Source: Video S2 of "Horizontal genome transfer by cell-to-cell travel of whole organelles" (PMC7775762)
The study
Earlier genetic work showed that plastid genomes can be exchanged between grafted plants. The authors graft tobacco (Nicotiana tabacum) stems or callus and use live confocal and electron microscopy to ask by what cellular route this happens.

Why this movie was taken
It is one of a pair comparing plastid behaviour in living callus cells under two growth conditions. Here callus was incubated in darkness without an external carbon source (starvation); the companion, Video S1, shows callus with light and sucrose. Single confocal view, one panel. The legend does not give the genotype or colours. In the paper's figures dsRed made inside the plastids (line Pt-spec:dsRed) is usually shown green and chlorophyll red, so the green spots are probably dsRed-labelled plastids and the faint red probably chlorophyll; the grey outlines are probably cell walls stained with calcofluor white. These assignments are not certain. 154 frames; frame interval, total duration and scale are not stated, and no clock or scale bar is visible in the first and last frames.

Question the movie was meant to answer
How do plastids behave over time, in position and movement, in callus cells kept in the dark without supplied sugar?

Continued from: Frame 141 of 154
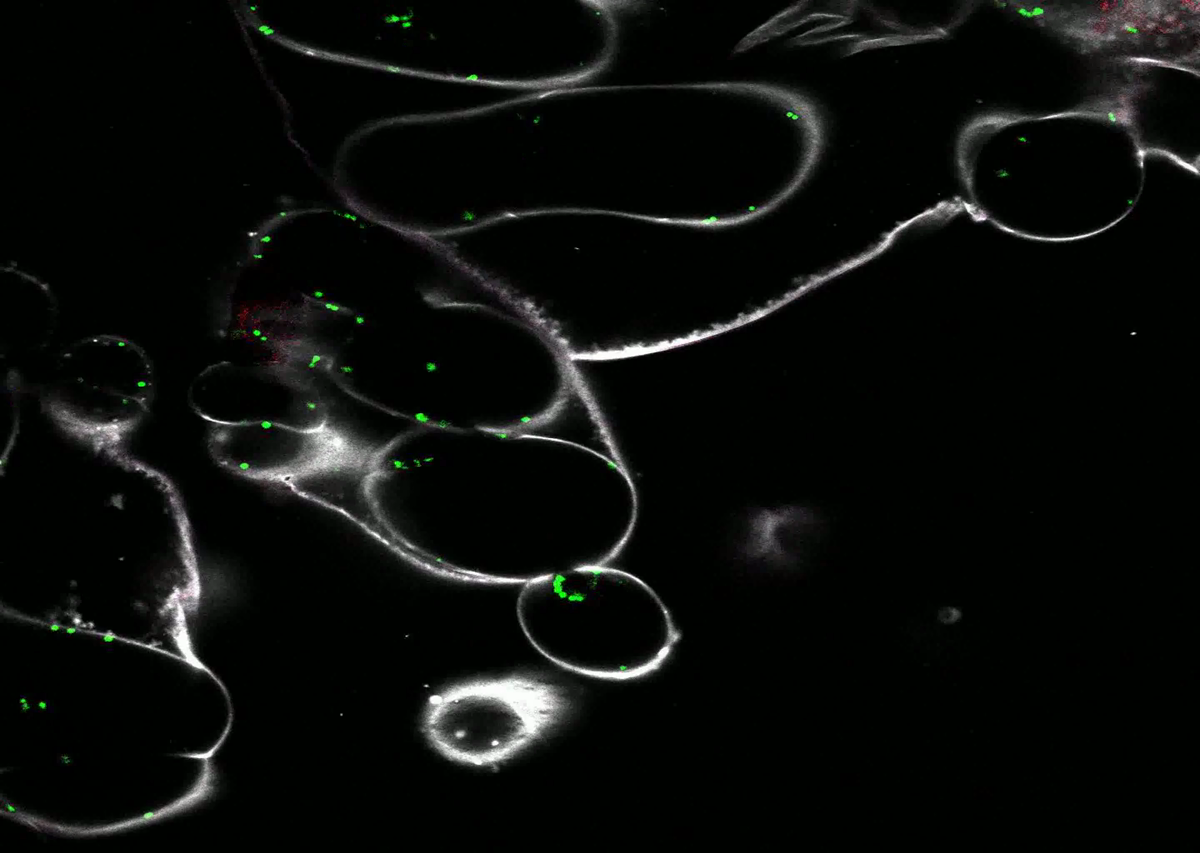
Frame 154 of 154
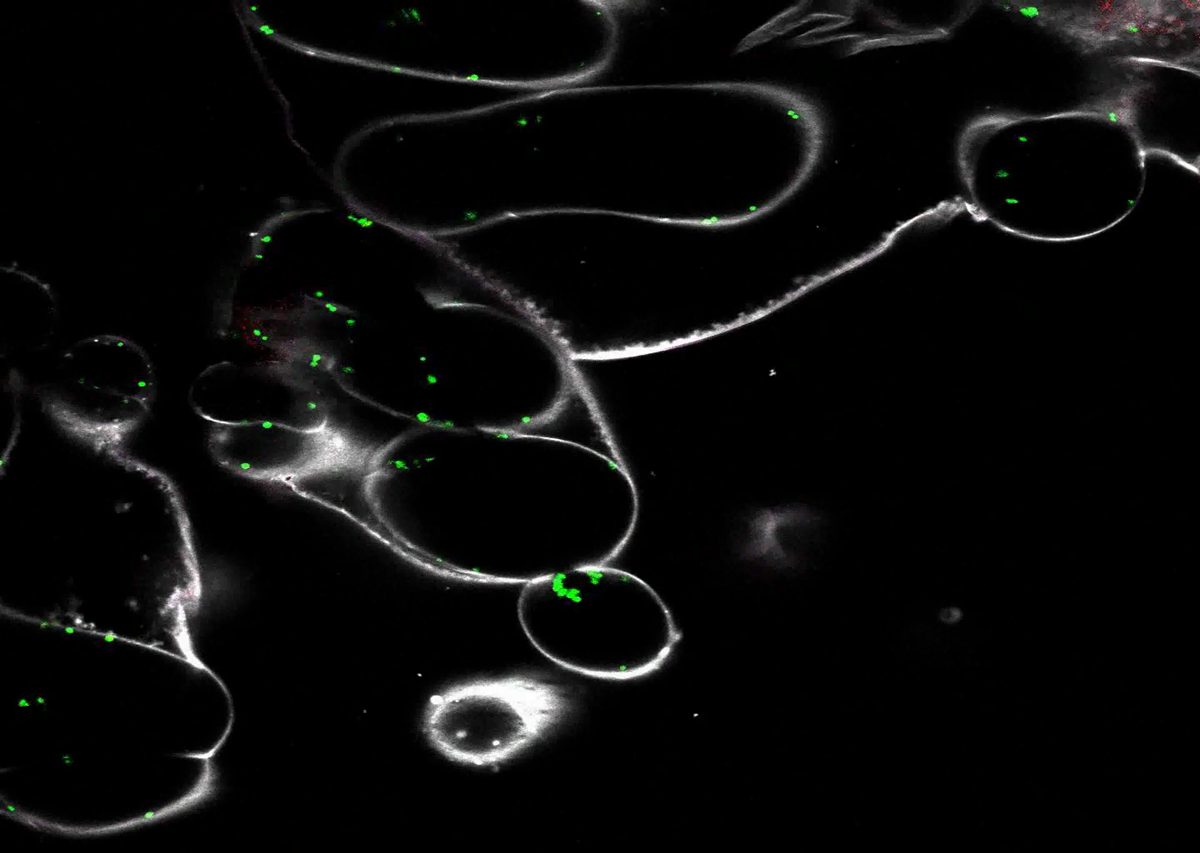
The probable perinuclear cup in the small round cell refills, so the dimming of its flank was not a lasting loss. Plastids reappear quickly on the faded side, restoring a U around the unlabelled space. The opposite side then slowly thickens into a short, dense row reaching inward, while a smaller group remains by the contact wall. Such fast recovery fits plastids shifting in depth with a shared pocket of cytoplasm better than new plastids forming.

In the cell holding the chlorophyll patch, the interior plastid stays and a smaller one appears near it late on, supporting a strand across the vacuole. Along that cell's upper wall, plastids bunch, string out and bunch again. One more plastid enters the section in the round cell at the far end of the tissue.

Most wall-side plastids hold position, but over the movie the interior groups are repeatedly rebuilt. Across successive 20-frame steps plastid outlines overlap by only 30 to 39%, against 68 to 73% in the fed companion, where even clusters away from the walls keep their places. Starvation in the dark therefore goes with more plastid movement, not less, provided both movies share a frame rate and magnification. Greater mobility could bring more plastids past shared walls, but no wall crossing is visible here.

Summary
These tobacco callus cells are probably mostly vacuole, so their plastids, probably marked by dsRed, are confined to thin cytoplasm under the wall, to likely strands and to local pockets. In other plant cells, the cytoskeleton moves and anchors plastids; none is labelled here. Time can be given only in frames.

Many wall-side plastids hold position, while groups away from the walls are repeatedly rebuilt. In the elongated cell, a cluster bends and opens into an arc (frames 1–41), largely leaves the section by frame 61, and its remnant creeps toward the rounded end by frame 81. The upper-edge cell loses its interior group by about frame 16, stays empty until plastids enter again from about frame 87, and its group then waxes and wanes until 154. In the small round cell, sparse plastids beside the neighbour contact build into a hook (81–101), a cup (101–121) and a dense U (141–154). Much of this probably reflects movement in depth rather than division. No plastid visibly crosses a wall.

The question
In darkness without supplied sugar, plastids stay mostly near the walls or in local clusters, but they are clearly mobile. Over 20 frames, 60–79% of wall-side plastids keep half of their area in place, against 19–48% of interior plastids or groups. In the fed companion, Video S1, the figures are 86–98% and 72–89%. Plastid outlines overlap by about 34% after 20 frames here and 70% in the fed callus, while the walls are similarly steady in both. Starved plastids therefore move more, which agrees with the authors' legend. The extra movement is intermittent regrouping and entry or exit from the section, with short runs along walls (frames 1–21 in the cell with the chlorophyll patch); sustained streaming is not seen.

The limits are real: neither frame interval nor scale is stated, so the comparison assumes matching settings; one movie per condition gives no measure of variation; a single section cannot separate travel from changes of depth; and light and sugar differ together. Greater mobility could bring more plastids to shared walls, but transfer is not shown.

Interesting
1. The small round cell's plastids gather around an unlabelled space beside the contact (101–154), probably a nucleus. The elongated cell forms a similar arc (27–37), and a round cell in the fed callus holds a comparable group throughout, so the gathering itself does not need starvation; the reshaping of these groups is what differs. Confidence is moderate for perinuclear gathering and low for any role in exchange. A nuclear stain with z-stacks would test it, as would counting such cups at contacts and free walls.

2. Starvation might be expected to slow transport that runs on ATP, yet the starved plastids move more than the fed ones. Reserves may still supply the motors, or starvation may loosen plastid anchoring; both are guesses. Anchored and mobile plastids also coexist within single cells, such as the elongated cell (1–81), so local tethering or cytoplasm thickness must matter too. I am fairly sure of the difference, unsure of its cause. Testing light and sugar separately, resupplying sugar, 3D tracking, and actin, microtubule or myosin inhibitors would separate these.

3. The faint, probable chlorophyll signal is diffuse and does not coincide with the labelled plastids (1–154), whereas about a third of the labelled plastid area in the fed callus carries it strongly. The starved plastids may have lost chlorophyll or never greened, unless detector settings differ; the diffuse patch may be autofluorescence from damaged cells or wall phenolics. Confidence is low. Emission spectra, a viability stain and electron microscopy of thylakoids would decide.

